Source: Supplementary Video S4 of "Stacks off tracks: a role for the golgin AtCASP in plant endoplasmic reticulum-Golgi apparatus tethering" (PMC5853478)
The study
The authors ask whether AtCASP, a coiled-coil protein anchored in cis-Golgi membranes, has a role in how Golgi bodies associate with the endoplasmic reticulum (ER). In living Arabidopsis thaliana cotyledon epidermal cells they use a focused infrared laser (optical tweezers) to catch and move Golgi bodies; the ER itself cannot be trapped. They compare lines expressing a control Golgi marker, full-length AtCASP, or AtCASP lacking its coiled-coil domains.

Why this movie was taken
It is the full-length AtCASP example. Green is GFP-HDEL, labelling the ER; magenta is mRFP-AtCASP, labelling Golgi bodies. Confocal images, single merged panel. The methods say that cells trapped on the confocal set-up were first treated with latrunculin B to depolymerise actin and stop actin-based Golgi movement; the movie legend does not mention it. The clock runs from 0 to 10.40 s (printed 10:40 s), 33 frames, so about 0.3 s apart. Scale bar 2 µm. The trap position is not marked in the first and last frames.

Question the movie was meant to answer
When a Golgi body is moved with the trap in a cell expressing full-length AtCASP, what do the Golgi body and the nearby ER tubule do relative to each other?

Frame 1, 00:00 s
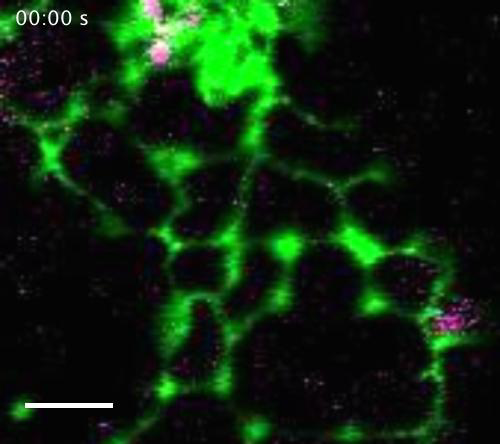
The cortical ER of this cotyledon epidermal cell forms a thin network between plasma membrane and vacuole, and GFP-HDEL, filling its lumen, shows tubules meeting at three-way junctions, small cisternae at some nodes, and polygonal meshes one to a few micrometres wide. A much brighter ER mass at one edge is probably a sheet or a thicker pocket of cytoplasm.

Plant Golgi stacks are known to work beside ER exit sites, receiving cargo from the ER and returning membrane to it, and they normally travel with the moving ER along actin, driven by myosin. If latrunculin was used here, as the methods suggest, that drive is removed, so the trap can test whether a physical tether links the two. AtCASP, anchored in cis-Golgi membranes with its coiled coils reaching into the cytosol, is a candidate for it.

mRFP-AtCASP marks a compact Golgi body and neighbouring signal against the bright ER mass, and a grainier body, about 1 µm across, beside a tubule junction at the far side of the network. That body touches or nearly touches the ER, but proximity alone does not prove attachment. One frame cannot show movement, and the trap is unmarked, so which body is held remains unknown.

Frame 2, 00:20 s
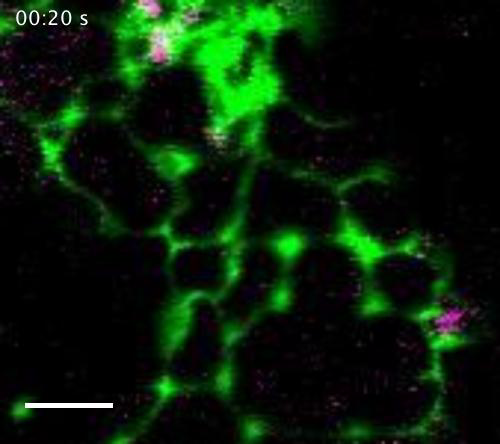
The ER and Golgi are being rearranged beside the bright ER mass, while most of the cortical network holds its shape. The lower lobe of the mass now reaches about 0.8 µm further into the neighbouring mesh, the gap within it has widened, and a small, grainy mRFP-AtCASP patch has appeared at its new tip, partly overlapping GFP-HDEL. This could be a Golgi body, perhaps one under the laser, moving with attached ER. It could equally be a body drifting into the optical section as the thick ER shifts, and one frame cannot separate these. The faint tubule that linked the nearby cisterna to the next junction is harder to make out, so it has thinned, moved or left focus.

The Golgi body at the far side looks more compact but stays lodged at its ER junction, with little net displacement. Co-movement has therefore not been tested there yet, and the trapped body remains unidentified.

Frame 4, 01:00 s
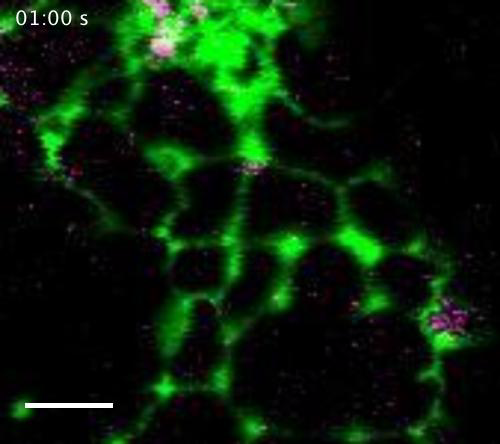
The small Golgi body at the tip of the ER lobe is now travelling, and the ER travels with it. The mRFP-AtCASP patch first advances about 0.7 µm away from the bright ER mass to the edge of the nearby cisterna, then turns and moves about 0.9 µm sideways to the long tubule. GFP-HDEL stays close behind throughout: the lobe lengthens into a column, then swings across to end in a swelling against the patch. Continuous movement with a sharp turn, while the far-side Golgi body and most of the network stay put, weakens the drift explanation and suggests this is the trapped body.

Because the trap does not hold ER, the ER is probably being pulled through a physical link, though streaming ER carrying the Golgi is not excluded. A thin tubule now joins the cisterna to the patch's new position. The Golgi body may have drawn it out after touching the cisterna, or the earlier tubule may have returned to focus. AtCASP's part in any tether cannot be judged without the comparison lines.

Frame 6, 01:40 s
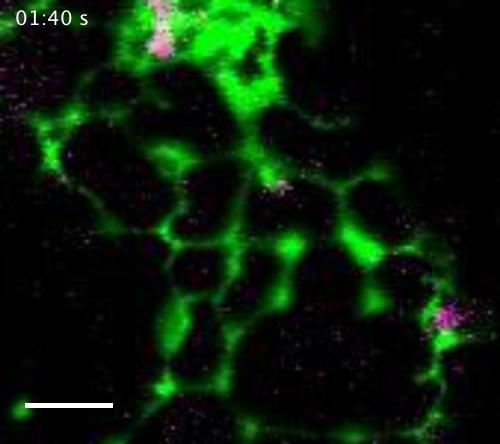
The Golgi body keeps leading, and the ER keeps following it into the next mesh. The small mRFP-AtCASP patch first moves sideways past the long tubule, then turns more obliquely away from the bright ER mass. It covers nearly 0.9 µm in two frame intervals while the far-side Golgi body stays lodged in its junction. The GFP-HDEL swelling follows just behind the patch through both steps, and by the second its connection to the mass has become a narrower, dimmer neck.

A leading Golgi body with ER thinning behind it fits a pulling force at the tip, which strengthens the tether reading, with membrane and lumen probably being stretched or redistributed along the neck. Self-driven ER extension carrying the Golgi is less likely but not excluded. The long tubule's upper end is left at the column's flank, fainter than before, so not all nearby ER follows the Golgi equally. The thin link to the cisterna has also faded, through thinning, loss of contact or a focus shift.

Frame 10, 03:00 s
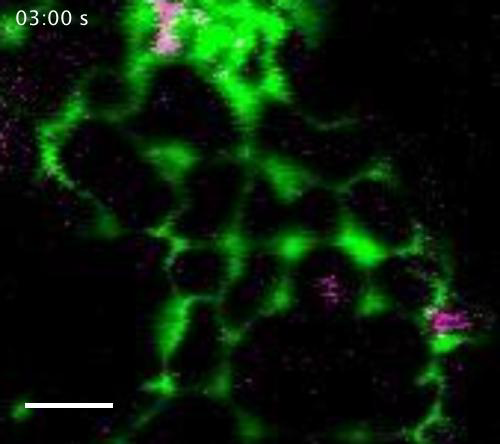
The Golgi body has now outrun its ER, and the ER has recoiled. As the mRFP-AtCASP patch moves about 2.5 µm across the mesh, the GFP-HDEL swelling first tapers behind it, then follows as a thin tubule to the next small cisterna. The patch makes its largest step past this cisterna, while the tubule thickens and reaches only as far as the cisterna. The tubule then shortens by about 1 µm into a blunt triangle, and the Golgi body continues into the open mesh with no visible ER attached.

This suggests the link gave way near the cisterna, perhaps when the ER snagged there, and tension in the stretched membrane pulled the tubule back. Its contact with the cisterna, fused or merely touching, did not last. A very thin or out-of-focus tubule could still connect them. Golgi movement without visible ER further weakens the idea that streaming ER carried it, and suggests the tether is strong enough to remodel ER but breakable.

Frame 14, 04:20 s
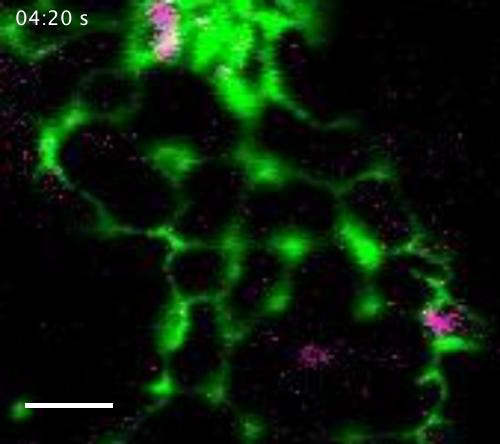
The detached Golgi body keeps moving without the ER, while the ER it had stretched finishes relaxing. The mRFP-AtCASP patch covers about 1.6 µm in four frame intervals, about 1.3 s. It slows to roughly 0.2 µm per frame as it passes between two small ER swellings, then jumps almost 0.8 µm into the large mesh. This sustained, directed travel fits a body still held by the trap rather than diffusing. Its dimmer signal may mean it is leaving the focal plane.

The recoiled GFP-HDEL triangle first withdraws its pointed tip, then settles into a small cisterna along the tubule that joins the bright ER mass to its neighbouring junction. This is probably membrane tension rounding up a released tubule and fits a broken link, though a tubule too thin to resolve remains possible.

Neither flanking ER swelling is drawn out as the Golgi body goes by. The closer one leans about 0.2 µm toward it and eases back as it leaves, which could be a weak, brief contact or the cytoplasm moving with the body. Passing close to ER does not by itself make a connection that pulls. The far-side Golgi body stays at its ER junction.

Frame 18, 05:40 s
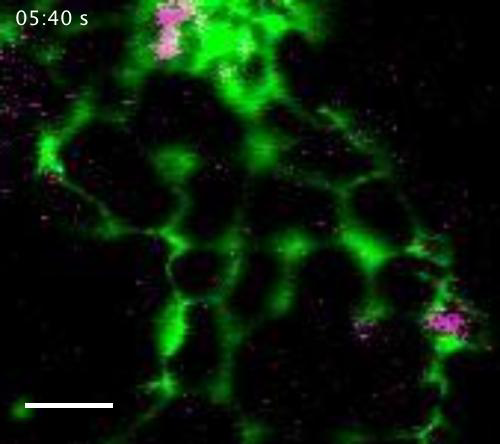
The Golgi body has changed course and come back to the ER, so a new contact may be forming. The mRFP-AtCASP patch creeps at first, then moves about 0.8 µm toward the far side of the large mesh. It then turns sharply and travels about 0.9 µm back toward the network, in steps of roughly 0.7 and then 0.25 µm as it reaches the free end of a short, blunt ER tubule. Such a turn fits steering by the trap. GFP-HDEL and the patch now touch or nearly touch, but the tubule has barely shifted, so a tether can be judged only when the Golgi body moves away.

The released ER is still adjusting: its small cisterna draws about 0.4 µm toward the bright ER mass, probably from residual membrane tension. Well away from the moving Golgi body, a free-ended tubule extends and appears to join the next junction, closing a mesh, unless it rose into focus. Some ER remodelling therefore probably proceeds without the trap, so only ER motion coupled to the Golgi body is evidence of tethering.

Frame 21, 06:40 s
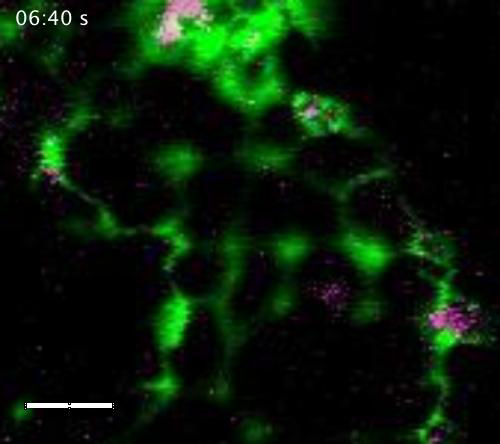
The Golgi body has left the ER again, and the ER does not go with it, so the contact at the blunt tubule did not become a tether that could pull far. The mRFP-AtCASP patch lingers at the tubule for one frame interval, then moves about 1 µm in two similar steps, away from the tubule and into the gap between two ER swellings. The tubule leans less than 0.2 µm in the same direction but sends no GFP-HDEL extension after it, so any adhesion was weak. The tubule dims, but other ER dims too, which points to focus rather than lost membrane. The contact was perhaps too brief for coupling, or the earlier break left the body without working tethers.

Beside the bright ER mass, a short ER strand curls within two frames into an oval about 1 µm across, enclosing weak, grainy mRFP-AtCASP signal. This may be a second Golgi body arriving with its ER, or the pair tilting into focus. The nearby cisterna briefly sends a thin tubule toward it. The trapped body is far away, so this remodelling probably does not depend on it.

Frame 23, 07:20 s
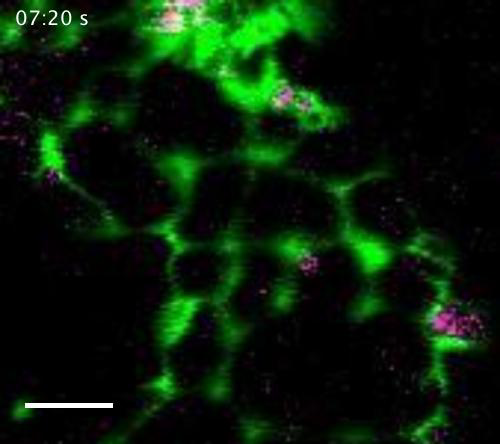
The trapped Golgi body has come back to the ER and may be making a new contact, this time with a swelling on the opposite side of the gap from the blunt tubule. The mRFP-AtCASP patch moves about 0.3 µm, then roughly 0.6 µm, stopping against the swelling's edge. The swelling barely shifts and sends nothing out to meet it, so the trap probably brought the Golgi body to the ER. Touching is not tethering, and only the next departure can test that. The blunt tubule has regained signal without following, so its earlier dimming was probably a focus change.

Beside the bright ER mass, the oval of ER and its mRFP-AtCASP signal shift together toward the mass. The oval narrows into a strand that now joins the mass, with two distinct Golgi puncta near the join. This co-movement away from the trapped body fits Golgi–ER association without pulling by the trap, though thick ER tilting through focus could look similar. The far-side Golgi body remains at its junction.

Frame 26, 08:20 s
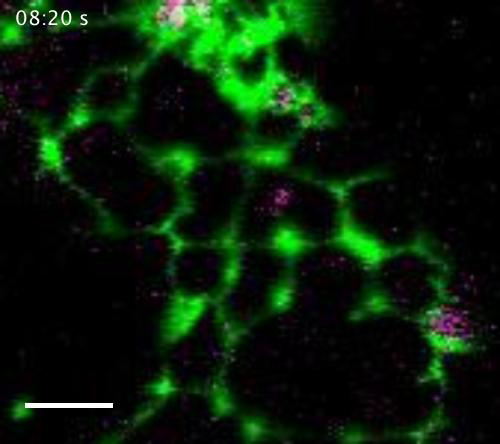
The trapped Golgi body has left the swelling by crossing to its other side, and it draws no ER out with it, so this contact did not become a tether that pulls far. The mRFP-AtCASP patch moves about 0.6 µm, straight across the swelling itself, then about 0.7 µm clear of it, and slows to roughly 0.3 µm as it enters the mesh back toward the bright ER mass. Crossing the ER this way without dragging it off suggests that the body slid above or below the membrane in the thin cytoplasm. The swelling stays in its node and becomes rounder, with no clear GFP-HDEL strand trailing, but it does shift about 0.15 µm in the direction the body leaves, while the next large node holds still. That could be a weak, short-lived contact or drag from the passing body.

Unlike the early ER pulling, brief contacts since the break have produced only such small deflections. A stable link probably needs longer contact, or the body lost its tethering sites. A very thin tubule is not excluded.

Elsewhere, several faint tubules look more continuous, which could be focus or growth. The paired Golgi puncta remain with their ER strand, and the far-side body stays at its junction.

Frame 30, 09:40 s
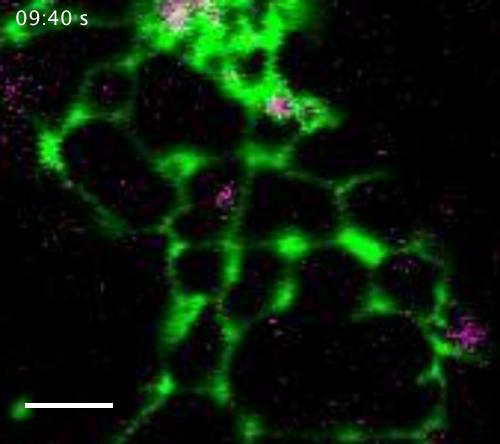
The trapped Golgi body has now crossed the long ER tubule, and once more the ER does not come with it. The mRFP-AtCASP patch first edges about 0.3 µm toward the nearby cisterna, turns along its underside for 0.4 µm, then takes two faster steps of 0.5–0.6 µm. It overlaps the tubule for a single frame before emerging in the next mesh. The tubule, faint in its upper part during the crossing, is continuous again afterwards, in nearly its original place and without a side branch. The body probably slid over or under it, so proximity and even apparent overlap do not produce lasting coupling on this timescale. The swelling it had crossed settles back toward its former place within two to three frames, so whatever shifted it was elastic and short-lived.

The far-side Golgi body, stationary until now, shifts about 0.4 µm outward and overlaps its ER junction less, though a faint ER strand still extends beneath it. This could be a loose, flexible association or a slight tilt.

One of the paired puncta stays against the bright ER mass; its partner fades within a ring of ER, probably leaving focus.

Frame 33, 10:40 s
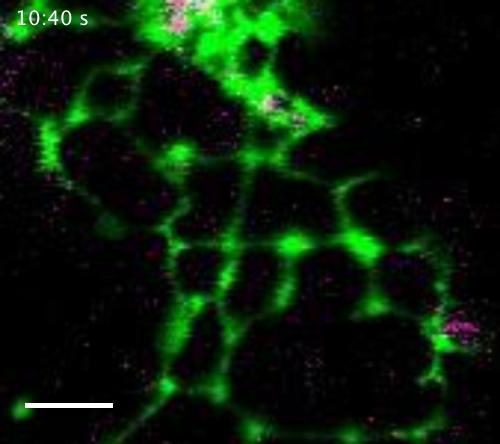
The trapped Golgi body comes up against the ER once more and then can hardly be told from it, so this last contact cannot be tested. The mRFP-AtCASP patch jumps about 0.8 µm to the edge of the cisterna bordering its new mesh, already dimmer. After that only faint grains remain over the cisterna, so the body probably lies against bright ER, partly out of focus. The cisterna bulges slightly toward the arriving body, then rounds up and shifts about 0.35 µm onward, roughly along the body's line of travel, and a thin strand to its neighbour becomes clearer. The body may be carrying the cisterna with it, but without a clear view of the body, pulling, pushing and a change of focus cannot be separated.

The far-side Golgi body settles about 0.3 µm back against its junction, fitting a loose but persistent association. The faded partner of the paired puncta reappears within its ER, supporting the focus explanation.

Overall, in this cell, ER followed the Golgi body closely at first, then recoiled, and later contacts drew out no visible ER tubule. That fits a physical but breakable link; whether AtCASP strengthens it requires the control and truncated lines.

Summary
In this cotyledon epidermal cell, the cortical ER forms a network of tubules and small cisternae, and Golgi bodies marked by mRFP-AtCASP sit against it. Plant Golgi bodies are known to exchange cargo and membrane with the ER. If latrunculin B was used, actin-driven travel should be largely absent. Times below are printed clock readings; the clock carries at 60 and one frame interval, about 0.3 s, reads as 20.

By 00:20, a small Golgi body, probably the trapped one, appeared at the tip of a lobe of the bright ER mass. It led the ER across the network through 01:40, drawing it into a column with a narrowing neck. Between 01:40 and 03:00 the ER thinned to a tubule. The Golgi body then outran it, and the ER recoiled by about 1 µm, relaxing into a small cisterna by 04:20. The Golgi body kept moving and met the ER at 05:40 and 07:20, then crossed a swelling by 08:20 and a tubule by 09:40, drawing out no visible ER tubule. ER that it passed closely leaned after it by only about 0.15–0.2 µm and relaxed. By 10:40 the body could hardly be told from a cisterna, which had shifted about 0.35 µm. Meanwhile the far-side Golgi body stayed at its ER junction, apart from a 0.4 µm excursion near 09:40, and most network nodes held their positions.

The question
The movie answers the question partly. The ER follows the Golgi body closely at first (00:20–01:40), then lags, separates and recoils (01:40–03:00). Afterwards the Golgi body moves alone, and renewed contacts (05:40, 07:20) end with no more than a slight lean of the ER (06:40, 08:20). This fits a physical link that can transmit force but breaks, with proximity alone insufficient for sustained pulling.

In the study's control example (STtmd-mRFP), a tubule stays with the trapped body along a path of roughly 30 µm at a similar average speed. Here the ER is lost after about 4 µm, so faster pulling is not an obvious cause. In examples lacking the coiled coils the trapped body also loses its ER. These are single cells, the trap is unmarked, the body starts beside thick ER, and a very thin or out-of-focus tubule could be missed. One cell expressing full-length AtCASP cannot show that AtCASP forms or strengthens the link; that needs counts across the lines. A published commentary reports that removing the coiled coils reduces ER dragging without abolishing it [PMC5853868].

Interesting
First, later contacts did not re-establish sustained pulling, although nearby ER leaned slightly toward the body at several encounters. Tethers may need time to form, or the break may have stripped them from the Golgi body. The lack of drawn-out ER is fairly certain; the small leans are close to the resolution limit and could be weak adhesion or drag, and the cause is a guess. Trapped Golgi bodies can make new ER contacts in other work [PMC5853868]. Holding a detached Golgi body against the ER for increasing times before pulling would test this.

Second, two untrapped Golgi puncta moved with an ER strand toward the bright mass (06:40–07:20) and were still with it at 10:40. They may share one ER domain and move as a unit. Confidence is moderate, because thick ER could tilt through focus. Fast z-stacks with an ER exit site marker would help.

Third, many ER nodes kept their places despite pulling and recoil nearby. Some may be anchored at ER–plasma membrane contact sites, as suggested for ER that "hooks" in place during Golgi trapping [PMC4809892]; this could also explain the apparent snag near the cisterna before 03:00. Node persistence is clear; anchoring is speculative. Imaging VAP27-1 or SYT1, which stabilises the cortical ER network [PMC5100027], during trapping and in mutants would test it.

